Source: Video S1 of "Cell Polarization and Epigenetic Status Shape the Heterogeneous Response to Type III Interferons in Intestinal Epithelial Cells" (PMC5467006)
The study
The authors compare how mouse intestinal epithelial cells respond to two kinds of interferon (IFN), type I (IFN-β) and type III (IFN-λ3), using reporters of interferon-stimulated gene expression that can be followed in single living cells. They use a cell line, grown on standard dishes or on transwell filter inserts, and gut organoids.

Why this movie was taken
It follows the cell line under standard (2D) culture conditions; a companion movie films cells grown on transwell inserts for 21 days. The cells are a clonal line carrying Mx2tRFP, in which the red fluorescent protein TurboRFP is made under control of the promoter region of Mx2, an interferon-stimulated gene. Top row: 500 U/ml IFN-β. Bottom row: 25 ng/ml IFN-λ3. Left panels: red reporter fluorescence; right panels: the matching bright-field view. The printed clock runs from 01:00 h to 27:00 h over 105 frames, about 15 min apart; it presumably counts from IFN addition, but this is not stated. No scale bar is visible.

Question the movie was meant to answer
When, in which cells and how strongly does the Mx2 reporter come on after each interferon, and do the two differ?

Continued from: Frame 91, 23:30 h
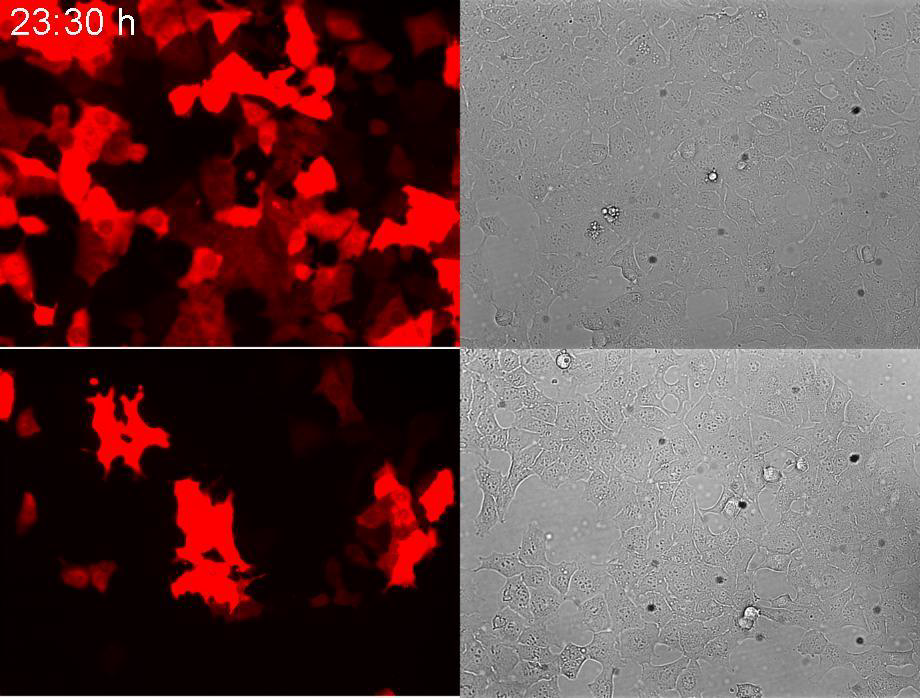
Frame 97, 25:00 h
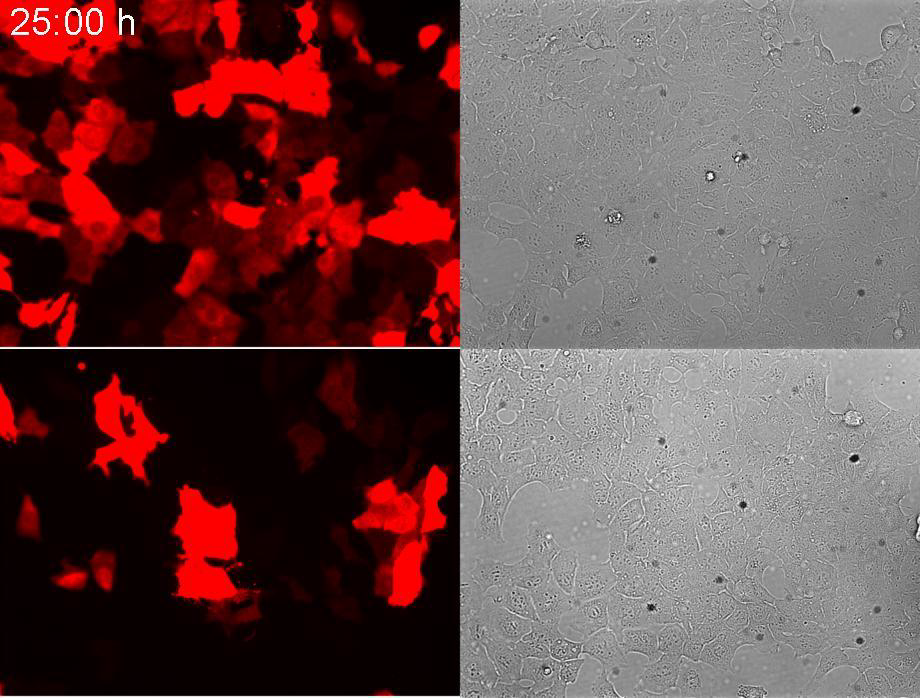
Proliferation continues in cells with high Mx2 reporter output. In the IFN-β-treated island at the lower left, one saturated cell rounds up by 23:45, becomes two-lobed at 24:00 and flattens from 24:15; its elongated neighbour rounds at 24:30 and splits into several bodies by 24:45. Both probably divide, and their products still saturate the display as they spread, so strong TurboRFP accumulation does not preclude division and the daughters inherit enough to stay bright. In the lower-central group, a dimmer responder also becomes two small bodies at 24:45 and flattens by 25:00, when another pair appears just beside it.

Under IFN-λ3, the rightmost saturated responder narrows and rounds by 24:30, stands as two round bodies at 24:45 and has spread again by 25:00: a probable division, so high reporter output is compatible with division here too. A very faint cell near the upper right becomes clearer by 25:00, fitting continued weak, late induction. Unlabelled cells that had rounded up spread again without clear signal, so the responding minority and the IFN-β contrast persist.

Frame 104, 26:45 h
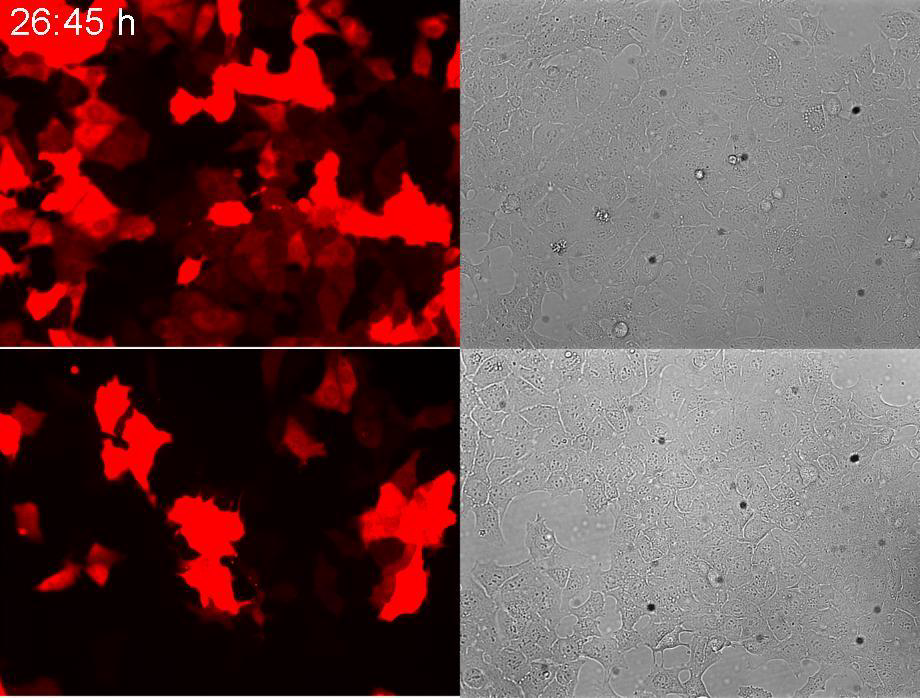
IFN-λ3 is still adding Mx2 reporter output late in the movie. Two dim responders toward the upper right roughly double or more on the display between 25:00 and 26:45. The lower one also compacts, so thickness contributes to its rise, but the upper one stays spread, which fits slow TurboRFP accumulation. Fainter cells between them and the right-hand cluster also strengthen, and the labelled area grows from about 28% to 32% of the field, so weak recruitment is not confined to one or two cells. Just above the right-hand cluster, a round unlabelled cell becomes two refractile bodies at 26:30 and flattens by 26:45 without detectable signal. Probable division therefore continues in silent cells too, and most of the population remains dark.

Under IFN-β, a saturated cell at the lower right rounds up at 25:15, looks split at 25:30, then spreads while still saturating: another probable division. A moderately labelled central cell narrows from about 26:00 and contracts into a compact, saturated body by 26:45; shape explains this better than new synthesis. In the lower-left island, one slender division product dims below saturation as it spreads, so not every daughter there stays at the brightest level.

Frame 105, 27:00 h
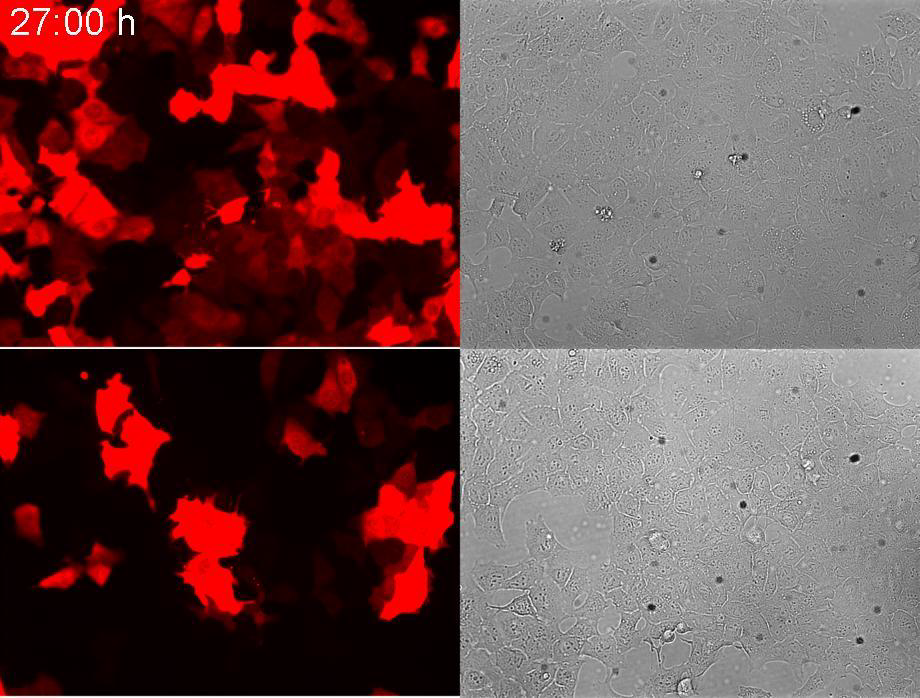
Cell division and contraction dominate this last step, while the contrast between the interferons holds. Under IFN-β, the compact, saturated cell left of the dim lower-central group becomes two small, tapered bodies lying side by side, so division is likely. Above it, another saturated cell narrows and leaves thin labelled strands on one side, probably retraction fibres. Under IFN-λ3, an unlabelled cell beside a gap near the bottom now appears as two small refractile bodies without detectable TurboRFP, while the labelled clusters barely change.

Across the movie, IFN-β switches on Mx2 promoter output earlier and in most cells, though at very unequal levels; IFN-λ3 acts later and in a minority, some of which reach saturation too. Label ends over about 94% and 33% of the two fields. That fits a cell-to-cell limit on IFN-λ3 responsiveness better than uniformly weak output. Receptor abundance is one candidate, but in human gut epithelial cells it affected the size of the response and did not account for the slower IFN-λ timing (PMC6287881). Saturation, one field per treatment and no untreated control limit the comparison.

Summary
Mouse intestinal epithelial cells sense IFN-β and IFN-λ3 through different receptors. From other work, both lead via JAK1 and STAT1/STAT2 to ISGF3, with TYK2 needed for type I but apparently dispensable for type III signalling (PMC7759678). ISGF3 would here drive TurboRFP from the Mx2 promoter region. Fluorescence therefore reports accumulated promoter output, also affected by cell thickness and division.

At 01:00 both populations are silent. Under IFN-β, a first cell shows a trace by 02:30 and about six by 03:15. Dimmer cells follow from about 04:15, and label covers about 60% of the field by 10:30, at very unequal levels. Under IFN-λ3, a trace strengthens through 05:15, two cells are clear by 06:00 and about eight by 10:30. Some approach saturation from about 15:00 and several clusters saturate by 19:15, while faint new responders appear slowly up to 26:45. Labelled area ends near 94% under IFN-β and 33% under IFN-λ3.

Both populations keep migrating and crowd into nearly continuous layers. Rounding cells brighten abruptly, and probable divisions, well seen at 07:00–07:30 and 17:15–18:00 (IFN-β) and at 10:45–11:30 and 22:30–23:30 (IFN-λ3), spread TurboRFP to daughters. IFN-λ3 responders divide in a burst at about 17:00–18:30. Unlabelled IFN-λ3-treated cells divide too.

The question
The two interferons differ clearly in this movie. IFN-β reaches a given labelled area about three hours earlier and labels most cells, from very faint to saturated; IFN-λ3 labels a minority, often in clusters, some equally saturated. The frames at 04:15 and 07:30 show the timing, 10:30 the difference in extent, and 23:30 and 27:00 its persistence.

When and in which cells are answered well for these fields, although onset means crossing the detection threshold. How strongly is answered only partly: saturation hides peak levels, and there is one field each and no untreated control. Under-dosing is not the obvious reason: in a related Mx2-reporter gut line, 500 U/ml IFN-β and 20 ng/ml IFN-λ2 each gave about 90% of maximal Mx2 induction (PMC5650613), though IFN-λ3 may differ. The cause is not tested. In human gut epithelial cells, receptor abundance affected the size of the response but did not account for the slower IFN-λ timing (PMC6287881).

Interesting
1. IFN-λ3 responders form clusters, and two lone responders each yield two labelled neighbours, by 11:30 and 22:00. The burst of divisions from 17:00 would fit related cells cycling together. Daughters might inherit responsiveness, or merely TurboRFP. Shared inheritance of the protein is likely; an inherited responsive state is speculative, and mouse fibroblasts that had not responded to type I IFN regained the usual spread of responses when sorted and restimulated (PMC7759678). Track lineages before IFN-λ3, then test whether sisters respond alike; also sort responders, let the signal decay and rechallenge them.

2. New IFN-λ3 responders keep appearing as cells crowd, including several toward the upper right that strengthen by 26:45. Density or early polarization could raise responsiveness, but slow accumulation explains this equally well; confidence is low. In the companion movie of cells kept 21 days on transwells, the IFN-λ3-labelled area is nearly half that of IFN-β at 14:30, against about one sixth here at 15:00, with display scaling unmatched. Polarization is reported to raise type III receptor expression in a related line (PMC5650613), yet in other epithelial cells those inside colonies respond less than those at the edge (PMC10912784). Add IFN-λ3 at several fixed densities and measure IFNLR1 and phosphorylated STAT1 per cell.

3. Saturated cells still appear to divide under IFN-β (23:45–24:45) and under IFN-λ3 (24:30–24:45), and most products stay bright. High reporter output thus seems compatible with proliferation over one day; I am fairly confident, but any slowing is unmeasured. Add a nuclear marker and compare cycle times with reporter level and untreated cells.

